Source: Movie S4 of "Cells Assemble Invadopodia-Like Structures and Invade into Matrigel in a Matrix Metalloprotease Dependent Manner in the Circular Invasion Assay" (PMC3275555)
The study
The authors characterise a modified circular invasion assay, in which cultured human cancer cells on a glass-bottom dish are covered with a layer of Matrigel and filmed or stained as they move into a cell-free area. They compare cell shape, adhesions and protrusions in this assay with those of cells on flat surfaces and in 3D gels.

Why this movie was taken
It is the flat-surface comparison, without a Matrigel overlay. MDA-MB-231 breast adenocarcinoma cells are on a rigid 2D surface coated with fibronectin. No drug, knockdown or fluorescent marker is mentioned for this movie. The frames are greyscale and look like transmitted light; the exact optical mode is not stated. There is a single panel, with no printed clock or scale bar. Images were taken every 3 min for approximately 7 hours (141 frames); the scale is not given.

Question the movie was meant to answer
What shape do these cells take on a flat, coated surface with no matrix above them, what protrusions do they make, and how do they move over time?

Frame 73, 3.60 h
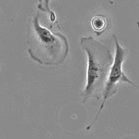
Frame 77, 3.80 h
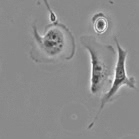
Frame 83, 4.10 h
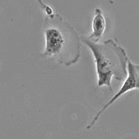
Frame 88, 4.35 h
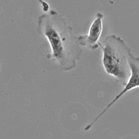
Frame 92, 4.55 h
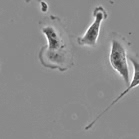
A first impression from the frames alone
Upper cell's front swings back and forth like a pendulum, mostly through the same side. Seen: the leading crescent faces one flank at about 3.2 h, the opposite flank at about 3.8-4.4 h, the first flank again at 4.6-5.7 h, the opposite flank at 6.0-6.4 h, and the first flank at 7.00 h. The transitions are continuous with, or join, lamella on the side facing away from the field top. The upper side never takes over, although a lobe tries there at 4.20 h. The body therefore zigzags with net drift to that favoured side. Inference: this may be a quasi-periodic polarity oscillator with a remembered axis, rather than random sector switching. Possible causes are alternating depletion and recovery of a front activator, microtubule or centrosome bias, or memory in persistent adhesions. The notes recorded each turn separately and did not link them. It is one cell with about two cycles, so chance is possible.

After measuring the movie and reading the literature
One cancer cell's front reverses four times
On a flat coated surface, one breast cancer cell moved its broad leading edge from one side to the other four times in about 3.9 hours, each time through the same end of the cell, so its path zigzagged; one cell and four events cannot show a rhythm or a memory.

What cannot be tested comes first. A rhythm, a favoured end and a memory all need many isolated cells, and a mechanism needs adhesion, Rac or centrosome markers. This movie has two crescent cells that can be followed for about three hours or more; only one alternates.

In that cell the reader's description largely holds. After leaving the cells at the field top, its front faces left, right, left, right and then left again, and 4 of 4 changes pass through the side away from the field top. The body zigzags, with 108 px of path for 62 px net. Drift and repeated frames do not explain it. Automated readouts are rough: they recover three of the four reversals, miss the last, and differ from the eye readings by a median of 33 or 22 degrees, with some large errors. The last reversal is still in progress when the movie ends.

The crescent does not rotate like a pendulum. In the first three reversals a new lobe forms where the lower end meets the concave rear edge, then curls up the old rear while the previous lamella fades. The fourth is messier: two lower lobes at f130-132, then a curling lobe at f137-138. If lobes always start at one end, alternation follows from geometry. The independent fact is thus one end winning 4 of 4, which a fair choice gives 1 time in 8; an upper lobe at f85-88 began and lost. The upper side is not forbidden, since the rim spreads over it several times.

Regularity is undecided. A memoryless process gives intervals this even 5.6% of the time if the fourth lobe is dated f137, but 14-18% if dated f130-131. The second cell reverses once at f4-20, then keeps a slowly turning front for about 2 h.

I favour a shape-based account. By eye, the losing end is a thin tail or point in 3 of 4 reversals here and in the second cell's single one. That the tail end is contractile and the broad end protrusive is inference, and the second reversal does not fit well. Chance, a weak oscillator and early contact with debris all remain.

The source paper says only that cells migrate randomly with fan-like lamellipodia; Figures 1, 2, 3 and 6 show no such tracks. Zigzag turning is established in amoebae and microglia, and perimeter-travelling lamellipodia that take over direction are described. What is left as new is a single carcinoma cell doing this with its whole front: a lead, not a result.

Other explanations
1. Chance choice of end (about 20%). 4 of 4 same-end has probability 0.125 two-sided; the random-sign test gives the same 0.125 because it is the same fact. Counting the failed upper lobe gives 4 of 5. Not excluded.
2. Quasi-periodic oscillator with remembered axis (about 10%). For: intervals 1.0, 1.45, 0.9 h if the fourth lobe is dated f137, CV 0.26; a memoryless process is that even only 5.6% of the time. Against: dated f130-131, CV is 0.42-0.47 and the figure is 14-18%. Three intervals from one cell; the second cell does not alternate. Neither shown nor excluded.
3. External bias from debris or neighbours above and to the right (about 10%). For: debris touches the upper side around f76-90. Against: it is out of contact in the last two reversals, which still go through the lower side, and the cell turns back right at f120-130; the second cell's reversal swung its front towards the field top.
4. Drift or spliced frames: under 1%.

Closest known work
Nearest: PMC3110194 (opened, passages): microglia and a model cell favour zigzag turns, as Dictyostelium does; proposed as general to crawling cells. Same: alternating turns with net drift. Left as new: only that 1 MDA-MB-231 cell does this by replacing its whole lamellipodial front, about 180 degrees at a time, over roughly hourly intervals.
PMC3310873 (opened, passages): cortical memory model for alternating Dictyostelium pseudopods; essentially the reader's memory idea. Differs: pseudopods lasting about 10 s.
PMC3914813 (opened, passages): transient lamellipodia that travel round the perimeter; a stabilised one takes over direction. Covers each single swing, not repeated use of one end.
PMC7380942 (opened, passages): Rac/Rho waves from front to rear in MDA-MB-231. Differs: no left-right reversal in passages read.
PMC2668753 (opening only): ordered pseudopods in Dictyostelium.
PMC4598171 (opened): galvanotaxis, not relevant.
Nine searches found no report of this in MDA-MB-231; the searches cover titles and abstracts only.

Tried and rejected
Component-based footprint segmentation leaked into debris and neighbours. First kymograph script failed, fixed in a check. Automated front angles miss the fourth reversal and disagree by over 100 degrees in several frames, so timing rests on eye-read arcs. Regularity test depends on how the fourth lobe is dated: 5.6% to 18%, inconclusive. The two daughter cells late in the movie were viewed: no full reversal seen in about 1.3 h, too short and crowded to score.

